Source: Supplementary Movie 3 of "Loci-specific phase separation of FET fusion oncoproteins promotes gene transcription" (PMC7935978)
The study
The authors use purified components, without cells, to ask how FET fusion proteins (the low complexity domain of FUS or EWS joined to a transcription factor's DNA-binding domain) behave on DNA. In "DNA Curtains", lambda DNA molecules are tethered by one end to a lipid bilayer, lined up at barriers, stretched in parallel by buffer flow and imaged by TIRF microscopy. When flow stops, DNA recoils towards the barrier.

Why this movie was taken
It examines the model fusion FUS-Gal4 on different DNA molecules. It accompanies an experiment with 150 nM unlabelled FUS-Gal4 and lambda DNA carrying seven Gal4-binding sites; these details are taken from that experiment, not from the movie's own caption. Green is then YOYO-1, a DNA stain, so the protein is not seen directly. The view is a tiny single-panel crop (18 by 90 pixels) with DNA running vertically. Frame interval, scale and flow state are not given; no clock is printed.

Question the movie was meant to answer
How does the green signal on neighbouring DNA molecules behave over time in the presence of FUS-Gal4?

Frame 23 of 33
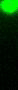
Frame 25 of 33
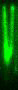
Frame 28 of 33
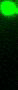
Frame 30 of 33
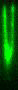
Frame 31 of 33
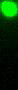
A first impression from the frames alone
The relaxed pair forms one nearly round mass centred between the two tethers, not two side-by-side coils. Frames: in 28 and 31 the YOYO-1 mass is about as wide as it is long (apart from a small side bump in 28), and its centre lies close to the midpoint between the tethers seen in 27 and 30. Reasoning: two independent coils, each centred on its own tether, should give an outline wider than it is tall by roughly the tether spacing, which is more than half the mass diameter. That excess is absent. The link may therefore hold while the DNA is slack, drawing both DNAs into one shared mass. This goes beyond the notes, which treated the recoiled state as uninformative. Caveats: the signal is saturated, the crop is narrow, and residual flow could lengthen two coils and make the outline look round.

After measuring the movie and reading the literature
Merged round blob does not prove linking
When flow stops, two neighbouring DNAs appear as one bright blob, but it is close to round in only one of three separate images and the saturated, cropped picture cannot show whether the protein still links the slack DNAs.

In this experiment DNA molecules hang from a barrier and stretch in flow. FUS-Gal4 joins two neighbours near their free ends into a fork. When flow stops, both collapse to the barrier. The first reader saw one nearly round blob and suggested that the protein still holds the slack DNAs together, since two separate coils should look wider than tall.

The tests that would settle this cannot be run here: unsaturated images, and unlinked pairs filmed in the same display. What follows is a check of the reasoning, on one DNA pair.

There are three separate recoil images: 23, 28 and 31; the first reader used two. The tethers are about 7.9 px apart. The blob is centred near their midpoint in two of three images. It is close to round in one of three: frame 31 is 15 by 14 px at level 240, but 28 is 16 by 12 and 23 at least 16 by 12, cut off by the picture edge. At half brightness all three fill the 18-px width and the core is saturated. In two of three, then, the missing width is partly present.

Do unlinked DNAs look different? Supplementary Movie 1 includes one recoil with green signal only, apparently before protein arrives. At level 240, three of four objects scored as two-tether are compact and centred (13x13, 14x13, 12x10 px); the fourth is 16x11 and may hold three DNAs. One of the three has a tether not found again in a later frame. At lower levels control pairs look wider than tall (23x14, 20x10, 16x11), unlike frame 31. The control therefore shows that compact single blobs can arise without protein; it does not show that they always do. It also uses another DNA substrate and display.

Simulated independent coils lose the gap between them under clipping. With 1.5-2.5 px of jitter, 10-36% have at most 2 px extra width; with neither jitter nor shape variation, none do. Coil size and jitter were assumed. Fits of one coil against two disagree between frames. Residual flow may also lengthen the later masses (inference).

The fork is back in the first distinct frame after all three recoils. A link that survives slackness, or one that re-forms, would both give this.

The paper prints this flow-off blob in Fig. 3b(iii), wider than tall, and counts fusion in 24 of 64 pairs, none without protein. It reads nothing from the outline, and my searches found no paper that does.

Seen: one centred merged image, close to round once in three. Untested: its cause. The shape does not support a persistent link.

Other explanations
1. The link persists when slack and shapes the outline (about 12%). FOR: frame 31 is close to round at all levels; the fork is back in the first distinct frame after 3 of 3 recoils (25, 30, 33). AGAINST: 2 of 3 recoils are wider than tall; some protein-free pairs are compact too. A link may also re-form at re-extension. That a link of some kind persists is likelier than that it shapes the blob; untested.
2. Residual flow or incomplete recoil lengthens two coils (about 40% as a contributor, compatible with the main account). FOR: fitted centre y = 4.5, 7.7, 8.0 in 23, 28, 31; the two-coil fit to 31 is taller than wide (sd 4.1/5.7); Movie 4's flow-off frame is clearly elongated. AGAINST: no flow record, stage shift not excluded.
3. Crop and saturation alone. FOR: 23 and 28 touch crop edges. AGAINST: 31 does not at levels 220-248. Contributes to 23 and 28; cannot explain 31 alone.
4. Light from another DNA. The bump in 28 touches the right edge; cannot tell.

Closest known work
Nearest: PMC7935978 (source, opened): same event, same flow-off blob, fusion between strands counted; does not read anything from the blob's shape. PMC10195810 (same laboratory's curtain protocol, opened in passages): same method, no recoiled-pair shape in the passages read. PMC13539107 (SMC condensates, opened in passages): coalescence and bridging between DNAs tested; different proteins and assay. PMC7932698 (HP1, not opened, abstract only): compacted DNA in local territories. Left as new: only the suggestion that outline shape reports a slack-state link, which is not supported here.

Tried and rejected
One versus two coils by clipped fits: answer differs by frame (one for 23, two for 28 and 31; equal round coils lose in 3 of 3), residuals 10-25 grey levels; not relied on. Movie 4 frame 8: three two-tether objects are 17x27, 17x30 and 20x30 px, and four elongated single-tether ones 10-13 px wide at level 200. Pairs are therefore wider by roughly one spacing, hinting at side-by-side coils, but recoil is incomplete, tethers may be missed, and other single-tether objects are 6-22 px wide, so it is only suggestive. Movie 5 moves little; Movie 2 showed no recoil in the frames viewed.

